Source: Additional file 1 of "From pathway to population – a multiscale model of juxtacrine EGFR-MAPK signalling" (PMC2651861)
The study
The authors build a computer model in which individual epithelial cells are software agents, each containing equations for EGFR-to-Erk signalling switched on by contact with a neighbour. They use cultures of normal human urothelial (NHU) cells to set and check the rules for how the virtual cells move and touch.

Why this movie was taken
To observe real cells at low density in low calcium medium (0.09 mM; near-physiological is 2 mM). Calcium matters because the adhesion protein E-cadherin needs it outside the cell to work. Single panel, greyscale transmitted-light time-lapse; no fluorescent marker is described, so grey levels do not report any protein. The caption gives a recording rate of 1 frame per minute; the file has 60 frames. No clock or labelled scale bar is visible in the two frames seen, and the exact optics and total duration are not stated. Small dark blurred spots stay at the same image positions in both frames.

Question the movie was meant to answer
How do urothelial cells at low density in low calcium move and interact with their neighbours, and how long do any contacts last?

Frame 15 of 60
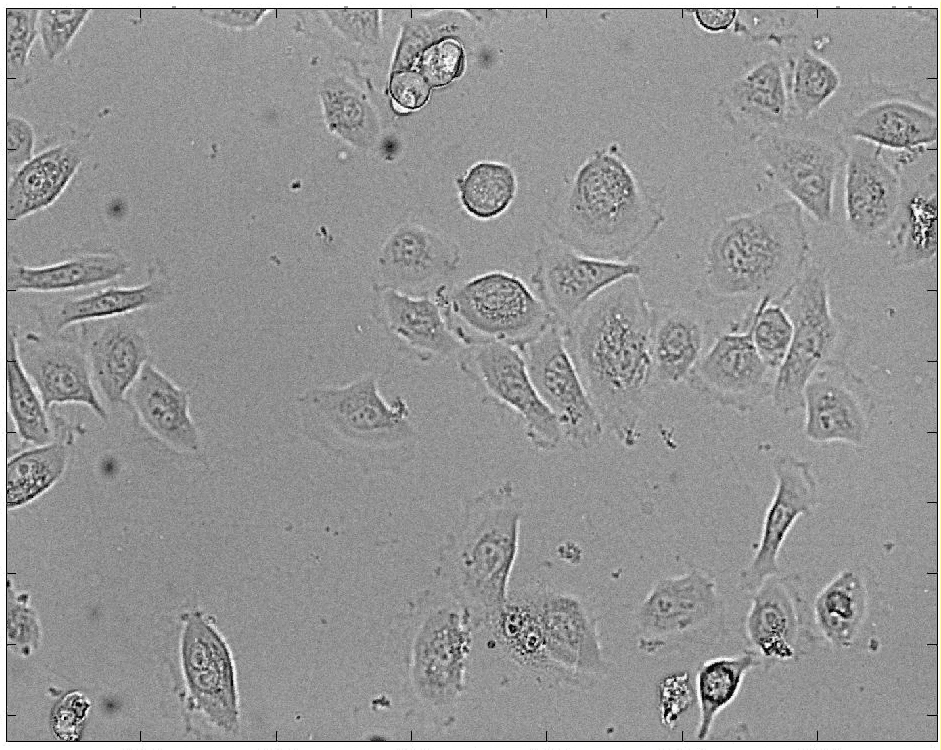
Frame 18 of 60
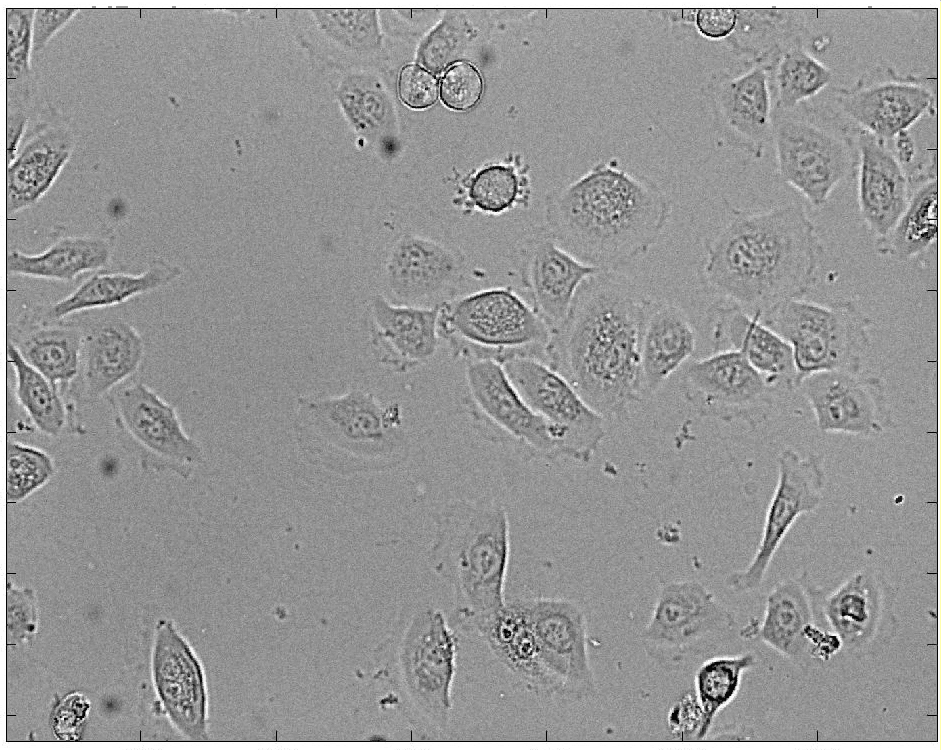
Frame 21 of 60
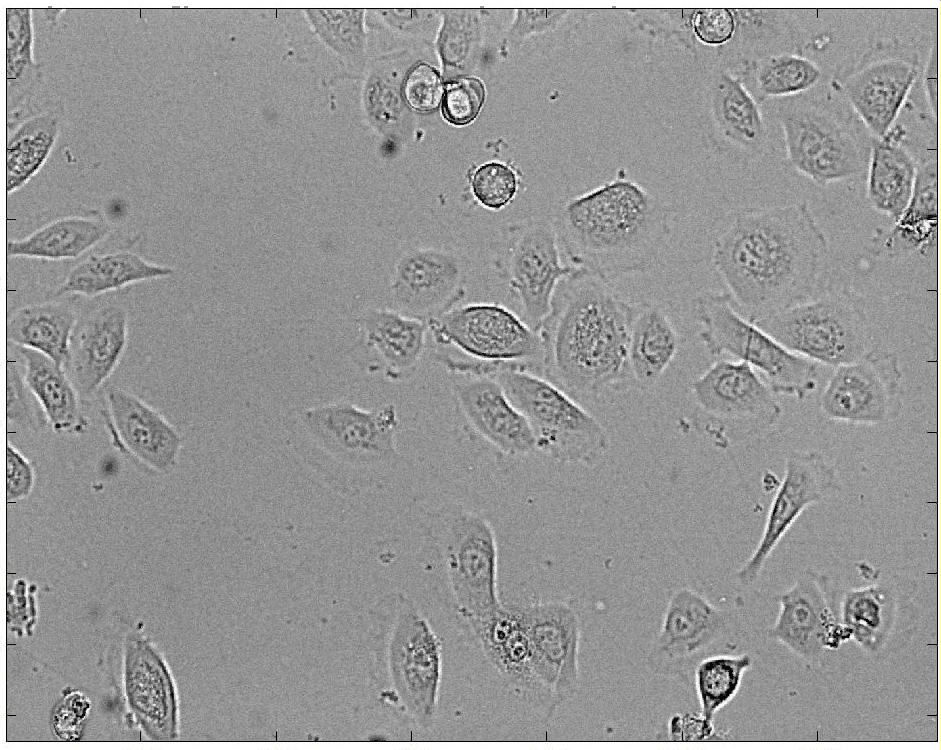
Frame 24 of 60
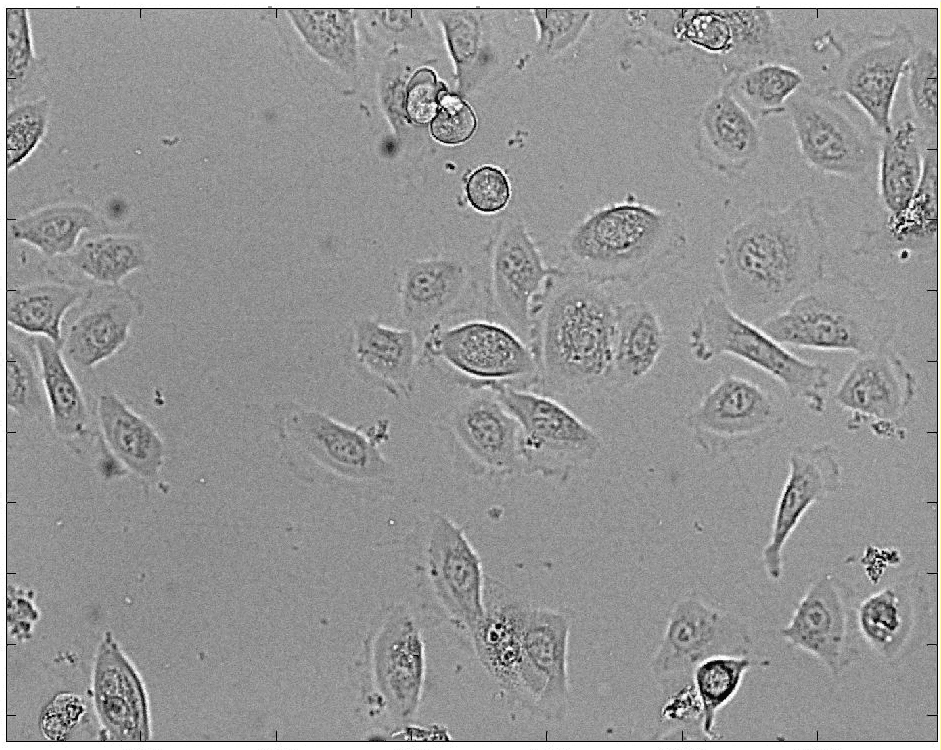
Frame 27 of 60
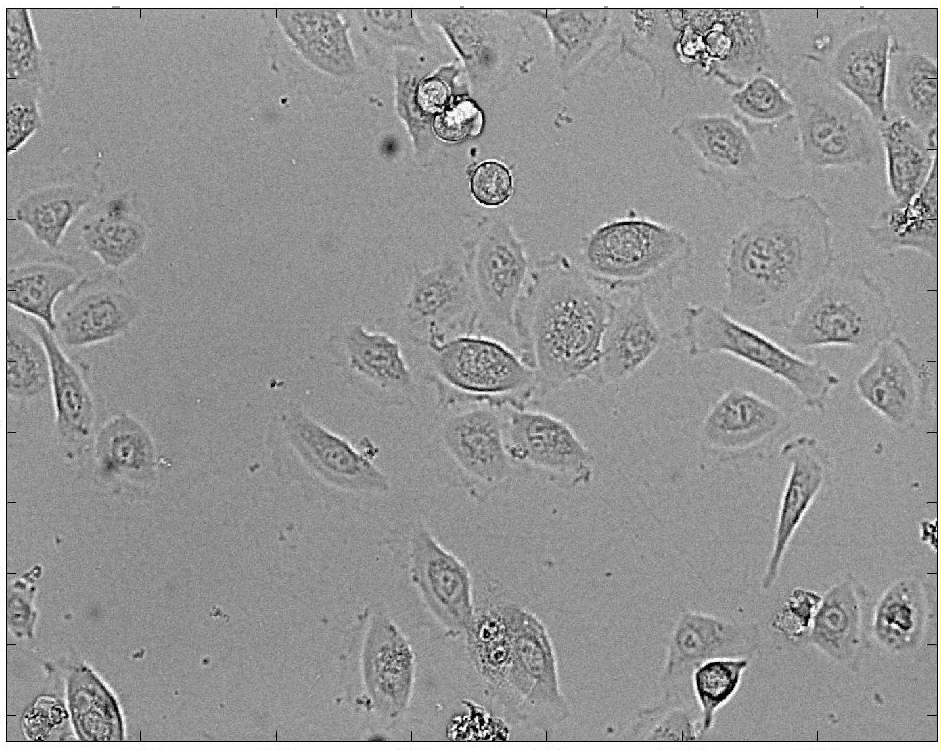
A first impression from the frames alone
In each division one sister blebs more, and the calmer sister respreads first. Frames: in the first pair, one sister is a smooth sphere by about frame 29 and flattens by frame 33. The other bulges until about frame 38 and flattens near frame 46. In the second pair, the left sister is lumpy and bright in frames 31-38 while the right is mostly smooth, and the right flattens first (42-44). In the third pair, the left sister is multilobed in frames 46-49 while the right is nearly smooth, and the right loses its rim first (51-52). Established knowledge: blebs at the poles during cytokinesis relieve cortical pressure and usually occur on both sides. Inference: cortical tension may be split unequally between sisters, and this could set when each regains grip and can meet neighbours. My earlier notes treated the pairs separately and did not record the shared order. Three divisions are few, and a pair ordered by chance would agree fairly often.

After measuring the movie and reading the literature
The sister that blebs longer may flatten later
In three cell divisions one new sister cell bubbled for longer than the other, and in two of the three that sister clearly flattened onto the dish later, while the third pair was close to a tie, so it is not shown that bubbling sets the timing.

Tests that would settle the cause could not be run: the movie has no marker for cortical tension or adhesion, one focal plane, and only three complete divisions. The one available test of cause, whether more blebbing means a longer delay, came out against it.

When an attached animal cell divides, it rounds up, splits, and the two daughters bubble (bleb) before flattening again. The first reader proposed that in each division here one sister blebs more and the calmer one flattens first.

Close-up sequences show three divisions of normal human urothelial cells. Flattening was timed by loss of the dark rim at seven thresholds. In pair 1 the calmer sister led by 13-14 frames at every threshold. In pair 3 it led by 1-3 frames at five, tied at one, and the last gave no time. In pair 2 the sisters tied at six and differed by one frame at one. My first single threshold had given three out of three; that does not hold. The order is therefore clear in two of three pairs, nearly tied in one, and reversed in none. Only pair 1 has a long delay.

The bleb difference appears in three of three pairs, but mainly late. Bright lobes covered 15.3% of one sister and 5.6% of the other in pair 2 (frames 31-37), 13.2% and 7.2% in pair 1 (frames 27-31), and 13.4% and 10.3% in pair 3 (frames 48-51). Both sisters bleb at first in every pair. In pair 3 the early brightness score points the other way, and pair 1's calm sister blebs until about frame 26. A smooth rounded cell scored near the calm sisters; a motion score failed that control.

Unequal tension is untested, and pair 2, with a strong bleb difference and almost no delay, speaks against bleb amount setting the timing. I favour late regain of substrate contact, at about 50%. In pair 1 the late sister is bright and overlaps its flattened sister, which suggests it sits higher; height is inferred. Pair 3 lies side by side and does not support tilt. Since a blebbing cell has not yet flattened, the order is partly built in, and chance remains serious.

The source passages and Figures 6, 7 and 8 do not report this. Unequal respreading is already in print for Ras-expressing MCF10A cells and replated normal cells (PMC7614879). Left as new is only the bleb-persistence pairing in two of three divisions. The high-density movie is too slow to test it.

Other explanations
1. Unequal cortical tension or membrane attachment sets both bleb duration and respreading (first reader). For: the bleb difference precedes flattening in 3 of 3, and in pair 3 arises without evident tilt. Against: no readout of tension; pair 2's large bleb difference has mostly zero lag. About 15%.
2. Chance: unrelated small differences. For: n=3, with one near-tie and only one long lag; two clear pairs agree in the stated direction by chance 1 in 4, and three would 1 in 8. Against: the bleb difference is stable to centre shifts in pair 1 brightness and in pair 2. About 30%.
3. Optical artefact: an out-of-focus sister looks brighter and lumpier. For: pair 1 late sister is very bright with double outlines at f25-29. Against: lobes change the outline in 3 of 3 pairs. About 5% as the whole account, though it inflates pair 1's score.
4. Size inequality: no consistent direction.

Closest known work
PMC7614879 (opened) is nearest: in MCF10A, bright-field movies show the two daughters respreading at different rates. Area ratio >=2 in 37% of Ras-expressing divisions, against <2 in 97.5% of controls; linked to severed retraction fibres and tilted spindles; replated normal cells also became more asymmetric. Same: unequal sister respreading in a human epithelial line, label-free. Different: urothelial cells, low calcium, no oncogene. Left as new: only the pairing of bleb persistence with respreading order, clear in 2 of 3 divisions and not scored in the passages I read there.
PMC6933522 (opened): CLIC1/4 loss causes abnormal polar blebbing; no per-sister respreading time in the passages read.
PMC4444126 (opened): blebbing at mitotic exit under electric fields and, less often, in sham cells; no sister comparison in the passages read.
PMC8490981 and PMC10104879: abstracts only, background on polar cortex loss and weak mitotic adhesion.

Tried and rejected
A single rim threshold (grey 100) gave 3 of 3; varying it reduced pair 2 to a tie at six of seven thresholds and pair 3 to a tie at one, so 3 of 3 was dropped. Motion score failed its smooth-cell control. Sister size: no consistent direction. More complete divisions in the main movie: none. S2: unresolved at 10 min per frame. Frame repeats: none, frame difference steady at 13.6-14.8 grey levels.

